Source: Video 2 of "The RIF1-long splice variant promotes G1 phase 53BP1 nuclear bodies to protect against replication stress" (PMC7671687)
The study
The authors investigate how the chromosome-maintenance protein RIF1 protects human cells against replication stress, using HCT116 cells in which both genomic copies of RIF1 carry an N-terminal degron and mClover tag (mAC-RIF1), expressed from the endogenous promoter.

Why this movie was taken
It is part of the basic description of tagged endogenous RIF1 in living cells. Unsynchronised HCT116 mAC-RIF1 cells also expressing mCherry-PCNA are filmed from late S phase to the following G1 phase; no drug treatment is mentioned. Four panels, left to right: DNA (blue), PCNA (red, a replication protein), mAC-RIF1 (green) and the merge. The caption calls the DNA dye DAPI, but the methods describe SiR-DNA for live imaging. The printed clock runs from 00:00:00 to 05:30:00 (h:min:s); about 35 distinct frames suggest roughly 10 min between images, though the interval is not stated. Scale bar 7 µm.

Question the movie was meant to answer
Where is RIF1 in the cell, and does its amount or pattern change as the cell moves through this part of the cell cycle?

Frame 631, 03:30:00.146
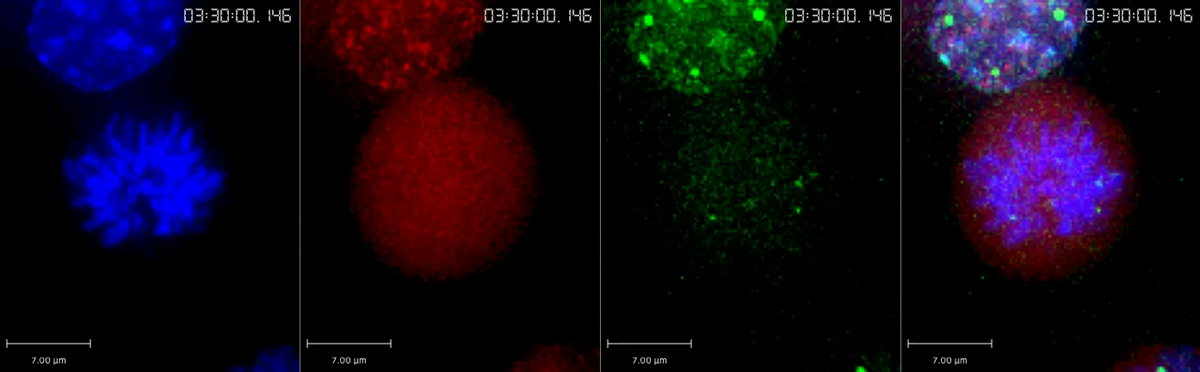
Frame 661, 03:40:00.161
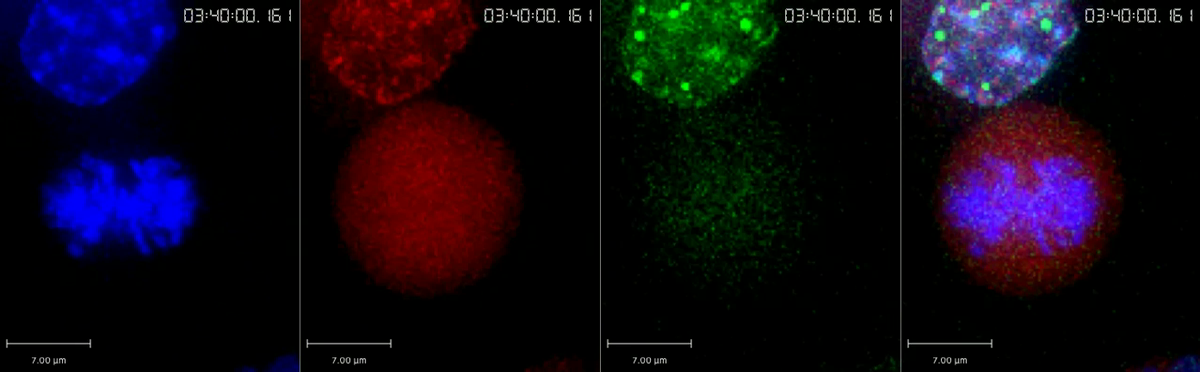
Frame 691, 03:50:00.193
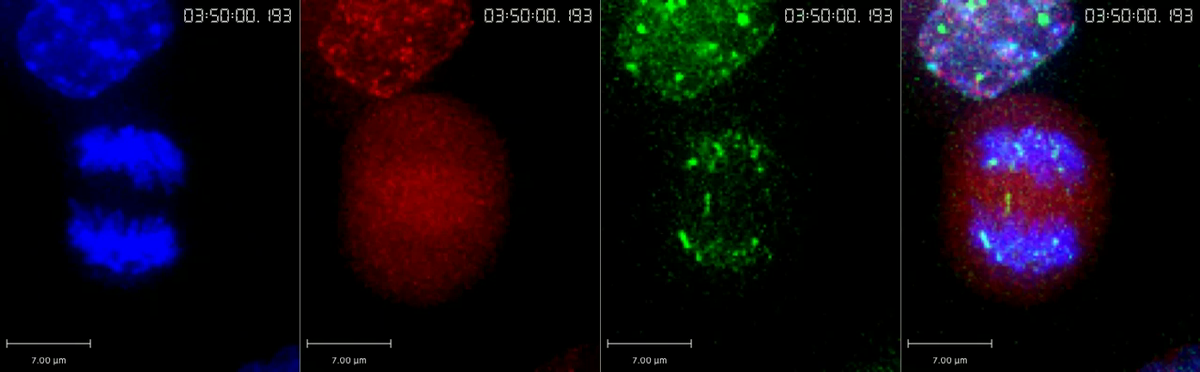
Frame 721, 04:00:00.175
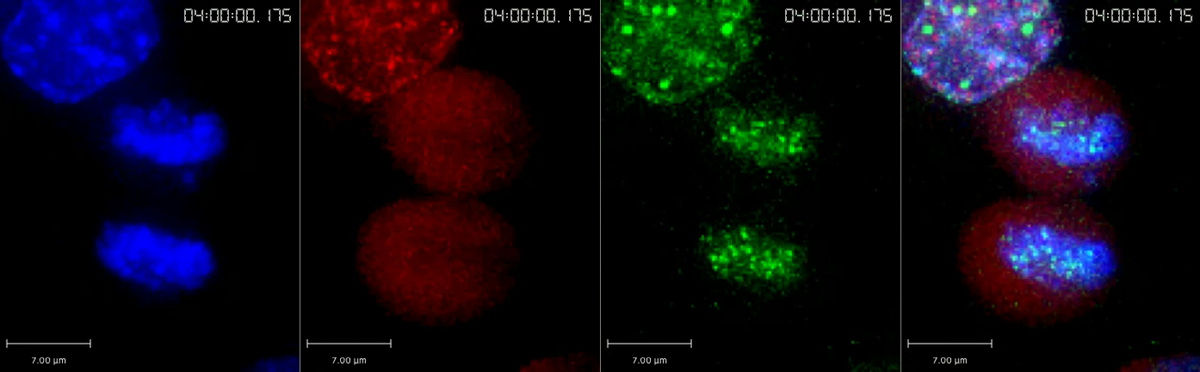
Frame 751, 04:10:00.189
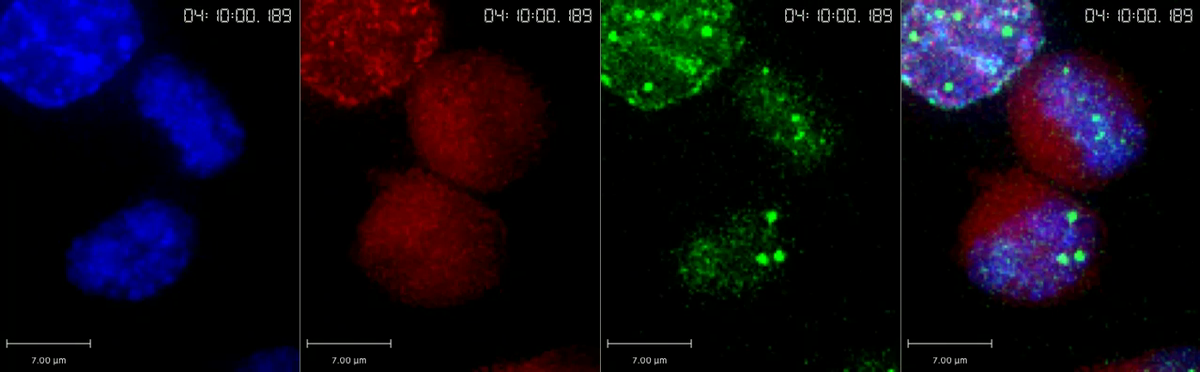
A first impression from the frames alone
Transient RIF1 thread between anaphase chromosomes, without matching SiR-DNA. Seen: at 03:50 a thin mClover-RIF1 streak of roughly 1.5-2 µm lies between the two sets, parallel to the separation axis and in a gap without visible SiR-DNA. It is absent ten minutes later, when the furrow is deep. Known: RIF1 joins ultrafine anaphase bridges that DNA dyes miss. Inferred: this may be such a bridge forming and resolving in an untreated cell, seen with endogenous RIF1. It spans only part of the gap, so it could be a broken or partly coated bridge, a structure on midzone microtubules, or an aggregate.

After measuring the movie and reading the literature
RIF1 thread between separating chromosomes, already reported
In one untreated dividing human cell, a short RIF1 thread lies between the two separating chromosome sets in a single image and is gone ten minutes later; the same paper already shows RIF1 on DNA bridges in untreated cells.

The decisive tests cannot be run here: the movie has no PICH, BLM or tubulin label, no z-stack and no images closer than ten minutes. What follows rests on one streak in one image of the only anaphase whose interzone is in view.

RIF1 helps resolve DNA links that still join sister chromosomes when they separate. The first reader saw a RIF1 streak between the separating sets of an untreated HCT116 cell and suggested an ultrafine bridge.

The streak is real. At 03:50 it measures about 2.1 by 0.5 µm and peaks at 197 grey levels, against an interzone background of 14.5 with maximum 69; none of 2277 other interzone pixels reaches the threshold of 80. It lies within 2 degrees of the separation axis. Its lower tip enters the lower chromosome set; about 1.3 µm of gap above it shows no clear RIF1. It is not seen ten minutes before or after. No DNA follows it: the excess is about 3 grey levels, and 31% of other columns are as high. The same measure finds a real DNA tail and an artificial bridge of 10 levels, but misses one of 3 and is marginal at 5. A very faint chromatin bridge therefore remains possible.

Several results count against a confident reading. The streak does not span the gap. Seven other elongated RIF1 bodies lie on the chromosome sets of the same cell, one as long as the streak, and three of them also lie near the axis. In untreated cells of this line, dye-positive bridges are about as common as ultrafine ones.

I favour a RIF1-coated ultrafine bridge, partly coated, out of focus or severed, at about 70%, because the paper shows such threads in these cells. The mechanism is untested: disappearance could be resolution, breakage, coat loss or defocus. Repetition is untestable, since Video 1 has no anaphase in its 81 distinct frames and the second dividing cell of Video 2 is cut off.

The source paper already makes the point. It states that in unperturbed anaphase cells mAC-RIF1 was sometimes at bridges, with BLM but not always with DNA dyes. Figure 1G and 1H show such threads, Figure 4 plots untreated rates and shows PICH with RIF1 after ICRF-193, and Imagestream counts RIF1 on bridges in 9 of 35 and 8 of 38 untreated mitotic cells. A review credits earlier work with RIF1's PICH-dependent, anaphase-only recruitment.

This is a single example of a result the paper reports with better markers. Interest is low.

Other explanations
(a) Faint dye-positive chromatin bridge coated with RIF1: about 13%. For: about 30% of untreated anaphases have one, and the test misses a bridge of peak 3-5 grey levels. Against: nothing brighter than about 10 levels there. 
(b) RIF1 rod or aggregate in the interzone by chance: about 12%. For: a 1.94 µm rod and 6 other elongated bodies on this cell's chromosome sets, and an elongated body in the neighbouring mitotic cell. Against: alignment and tip contact, though 3 of 7 of those bodies also lie near the axis. 
(c) RIF1 on midzone microtubules: about 4%. For: axis-parallel position; no tubulin label to test it. Against: a single line rather than an array. 
(d) Noise or compression artefact: under 1%; 0 of 2277 other interzone pixels reach the threshold.

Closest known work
Nearest: PMC7671687 (source, opened). Same cells, tag and untreated condition; RIF1 bridges that are BLM-positive and sometimes dye-negative. Left as new: only that this movie's own thread, present in one image and absent in the next, is not described. 
PMC8565832 (review, passages opened): RIF1 goes to ultrafine bridges in a PICH-dependent manner, only in anaphase, and is needed for their timely resolution, citing Hengeveld 2015, which my search did not return and I did not open. 
PMC3338505 (abstract opening only): centromeric ultrafine bridges are physiological and carry BLM and PICH; RIF1 not mentioned in the part read. 
PMC11148042 (abstract opening only): fission yeast Rif1 hinders resolution of telomere entanglements in mitosis; different organism.

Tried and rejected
Continuation to the upper set: a RIF1 focus at (112,165) is nearly in line, but the ridge between (25-44 grey levels, a biased maximum) is not clearly above background. DNA counterpart: none found, with sensitivity checked by a real tail and by artificial bridges. PCNA bleed-through: none clear. Other anaphases: none with the interzone in view in either movie. Orientation as a unique mark of a bridge: weakened, since 3 of 7 elongated RIF1 bodies on the chromosome sets are also within about 15 degrees of the axis. The vertical line filter also fired at the sites of large G1 foci, so it was not used there.

